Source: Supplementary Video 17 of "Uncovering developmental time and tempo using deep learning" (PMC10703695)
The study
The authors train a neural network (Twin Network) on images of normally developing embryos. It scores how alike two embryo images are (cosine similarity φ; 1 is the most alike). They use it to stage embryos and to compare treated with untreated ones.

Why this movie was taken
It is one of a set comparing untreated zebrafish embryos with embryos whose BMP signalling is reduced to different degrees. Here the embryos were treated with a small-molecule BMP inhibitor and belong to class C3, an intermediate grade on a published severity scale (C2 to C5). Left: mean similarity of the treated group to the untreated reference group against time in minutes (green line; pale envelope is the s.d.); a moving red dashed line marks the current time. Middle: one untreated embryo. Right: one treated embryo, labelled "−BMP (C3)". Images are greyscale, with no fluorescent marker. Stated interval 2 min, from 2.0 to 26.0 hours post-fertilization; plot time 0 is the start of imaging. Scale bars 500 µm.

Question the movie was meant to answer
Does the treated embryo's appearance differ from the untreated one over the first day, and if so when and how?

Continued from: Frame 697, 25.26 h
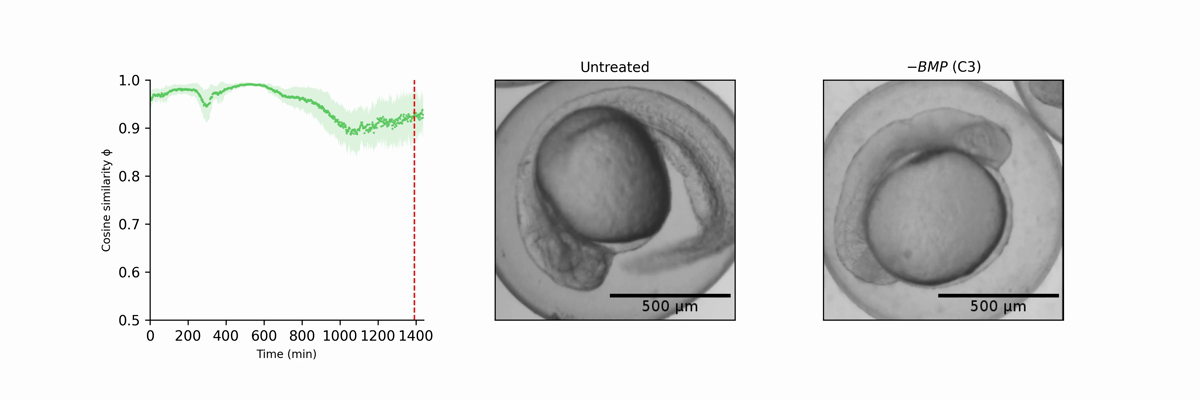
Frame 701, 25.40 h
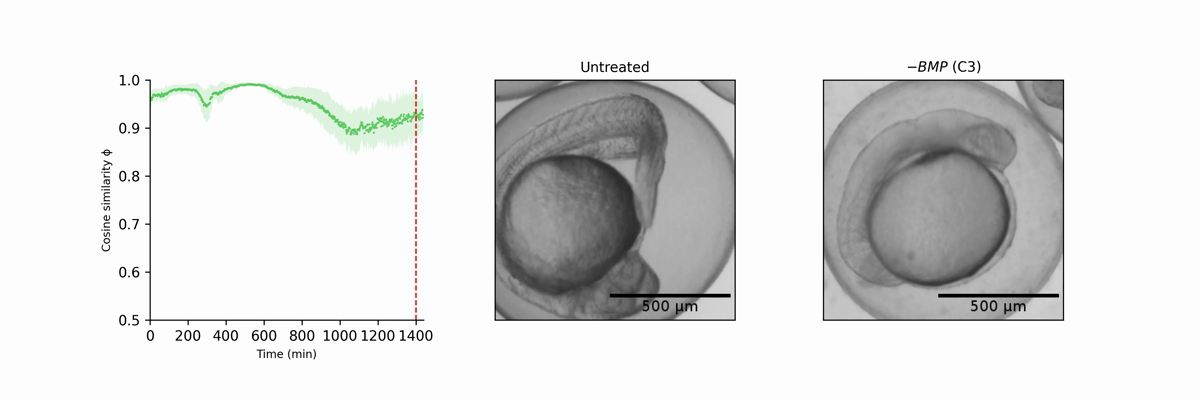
The untreated embryo coils again, this time bending its tail more than turning its body. At 25.33 h its head and yolk are almost where they were, but the tail has curled up end-on beside the yolk. By 25.36 h the whole embryo has rolled, with its tail folded sharply toward the head, and it barely moves by 25.40 h. Bending ahead of the larger turn fits axial muscle contraction pushing the trunk against the chorion, although 2-min sampling cannot show the contraction itself. Chevron somites and the granular yolk extension are clear along the arched trunk.

The treated embryo changes much less than during its tail movement just after 25 h: the short knob comes back into view beside the blunt posterior end by 25.33 h, while the eye and a dark spot on the yolk stay nearly in place. A small twitch, tilt or focus change could each do this. It still has no long free tail or yolk extension, and group similarity stays near 0.92.

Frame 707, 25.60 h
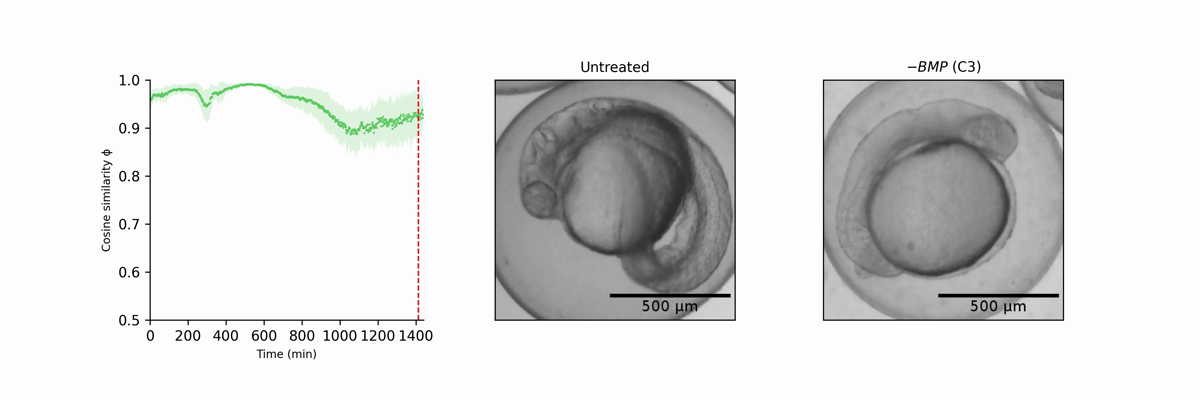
The untreated embryo keeps coiling, and now it turns step by step, head-first, around the chorion. Its tail partly straightens by 25.47 h, its head has moved around the yolk by 25.50 h and again by 25.60 h, and head to tail runs the same way round throughout, as in its earlier turns. Tail bends pushing on the chorion probably drive these turns, although the 2-min sampling misses the strokes. The tail finally folds back beside and partly across the yolk, which explains the bands there.

Its new view shows pale, partitioned spaces in the brain, probably fluid-filled ventricles between neuroepithelial folds, with the ear vesicle behind them.

The treated embryo's striped posterior end changes outline slightly again while its eye and yolk nearly keep their places. Weak twitching fits, but a small tilt or focus change could mimic it. The end remains blunt, without a long free tail or yolk extension, and group similarity stays near 0.92.

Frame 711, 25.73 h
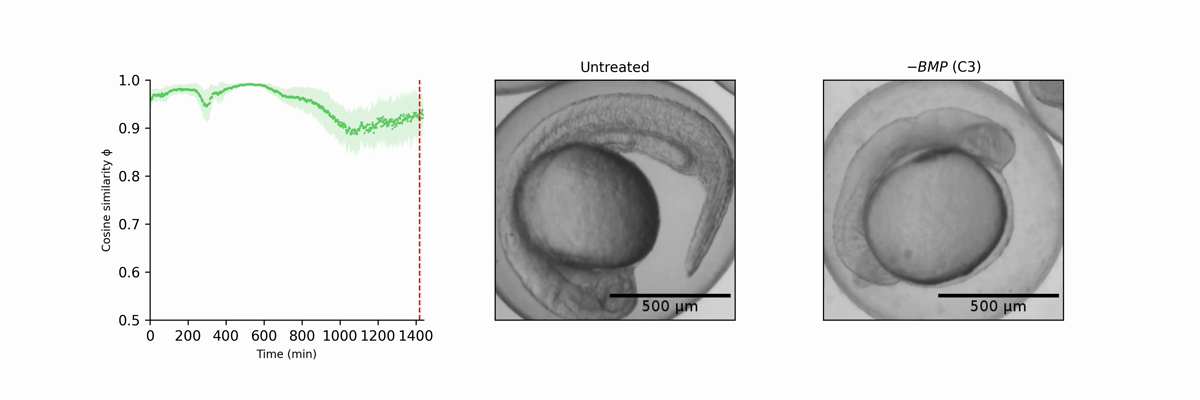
The untreated embryo keeps turning head-first around the chorion while its tail unfolds, as expected if bouts of axial muscle contraction alternate with relaxation. By 25.63 h its head has advanced around the yolk, and it has rolled side-on with the tail bent sharply beneath the yolk. By 25.73 h the head has moved on again and the tail hangs free, so this turn ends with the trunk less bent. That favours relaxation after a coil, although the strokes fall between frames.

The straighter pose shows what posterior outgrowth has built. The yolk extension ends as a blunt, pale finger under the trunk, and the tail tapers for nearly half a millimetre beyond it.

The treated embryo has neither structure. Its blunt end changes outline against the yolk and back again, while a field shift moves the whole chorion; this reversal again fits weak twitching or a slight tilt. Group similarity stays near 0.92 to 0.93, with no visible posterior rescue.

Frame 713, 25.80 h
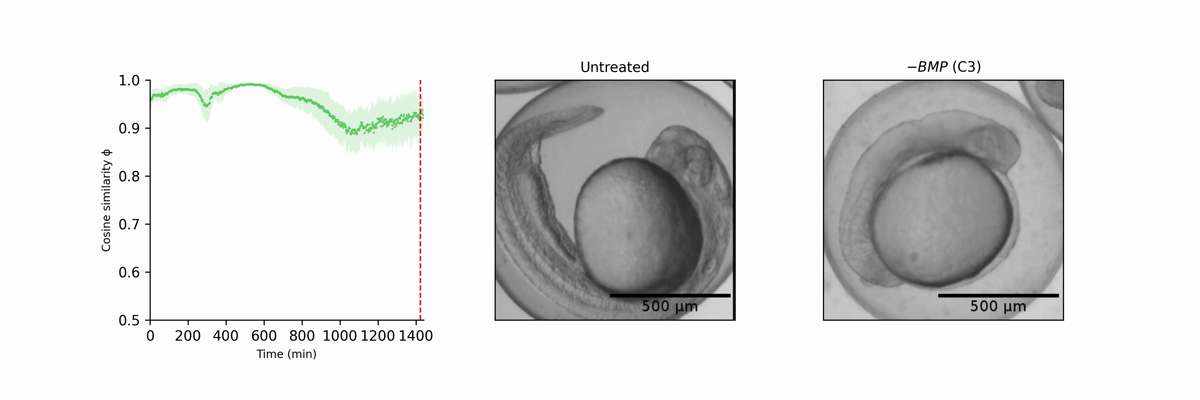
The untreated embryo makes another fast head-first turn and then rests, as expected of intermittent coiling. Between 25.73 and 25.77 h it swings more than a third of the way around the chorion, and it nearly holds that pose at 25.80 h. Head to tail still runs the same way round, so the embryo has slid along the chorion rather than flipped over. The tail that hung free now bends sharply just beyond the yolk extension. A tail stroke against the chorion probably drove the turn, although it falls between frames.

The turned head shows the eye with its lens, and an oval containing a dark spot lies well behind it beside the hindbrain, supporting its identification as the ear vesicle with otoliths.

The treated embryo shifts only slightly, with no clear movement of its own. Its short, blunt posterior end stays against a round yolk, without a free tail or yolk extension. Group similarity holds near 0.92 to 0.93, so the posterior defect persists.

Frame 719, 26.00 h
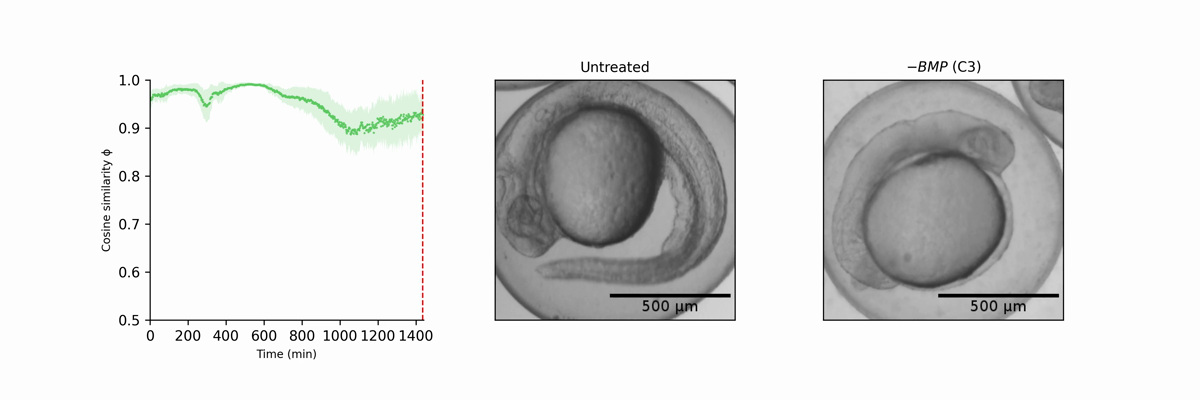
The untreated embryo is still coiling as the movie ends, swinging between two nearly opposite poses. Its head moves about halfway around the chorion by 25.87 h, returns to the far side by 25.90 h with the body rolled, and is back in almost the same pose by 26.00 h. This supports the earlier idea that a long trunk, bent by spontaneous contractions, settles into a few favoured positions. A pale rim around the tail tip at 25.90 h is probably the median fin fold.

The treated embryo shows no clear movement of its own. It ends with a formed eye and somites, but a blunt posterior end against a round yolk, with no long free tail or yolk extension.

Low BMP therefore gave no lasting visible difference until about 11.5 h, then mainly a posterior defect, consistent with lost ventral and tail fates and misdirected convergence. Group similarity ends near 0.93; its partial recovery has no counterpart in this embryo's tail.

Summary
Zebrafish embryos generally pattern the dorsoventral axis with a BMP gradient: high BMP specifies ventral and much tail fate, low BMP permits dorsal fates, and cell movements then shape the body. Here, both embryos cleaved on an uncovered yolk (2–3 h), spread the blastoderm (about 5 h) and formed a germ ring (6.5–7.5 h), with the treated one slightly behind. From about 11.5 h the treated embryo became oval, then pear-shaped by 14 h, probably because widened dorsal tissue extended and constricted abnormally. Its tail end then curled under into a short hook (about 15 h) that closed against a rounding yolk. The untreated embryo freed its tail bud (17 h), narrowed its posterior yolk into an extension (17.5–19.5 h), tapered its tail and changed pose almost continually after about 20 h, consistent with spontaneous coiling. The treated embryo formed somites and an eye, but its posterior end stayed short and blunt. Reduced ventral and tail fates, together with misdirected convergence, probably explain this, although the movie shows neither fates nor signalling.

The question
Yes, the treated embryo looks different, from about 11.5 h onward, and the movie answers this partly. Earlier contrasts fit a stage offset. The group-similarity dip near 7 h also occurs in the study's Shh-inhibited group, but it is deeper in the more severe BMP classes, so an early effect is not excluded. The oval and pear shapes (11.5–14 h) are the first clear defect. The study's milder C2 embryo passes through similar shapes yet later extends a free, curled tail, so the loss of outgrowth appears graded. At 17.04 h the untreated tail bud curls free while the treated end is blunt; at 24.46 and 26.00 h the treated embryo still lacks a long free tail and yolk extension. Group similarity falls from about 0.99 near 11 h to about 0.89 near 20 h, ending near 0.93. One embryo per condition, changing poses and no fate or BMP marker limit the answer on cause and exact onset.

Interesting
1. The treated embryo formed stripes, probably somite boundaries, by about 15.5 h without growing a long free tail. Segmentation may therefore tolerate BMP loss that blocks outgrowth. I am fairly confident of the stripes, less of normal clock function. Counting somites and imaging a her1 reporter alongside tbxta-positive progenitors would test this.

2. The treated yolk was pear-shaped at 14 h, rounded up from about 15 h as the tail tip curled under, and never formed an extension. Dorsalized tissue may squeeze it briefly, then fail to hold it narrow. The shape change is clear, the mechanics a guess. Tracking cells by light-sheet microscopy and cutting the tissue by laser to see whether the yolk recoils would test it.

3. The untreated embryo turned often after about 20 h, always with the same head-to-tail direction round the yolk. The treated one rarely moved, but its tail end swung out and back at 24.20 h and again around 25.1 h while its eye and yolk stayed put. It probably has working muscle that gains little leverage from a short trunk, though its motor circuits may also be weak. Fast imaging of dechorionated siblings, with calcium imaging in motor neurons and muscle, would separate these.

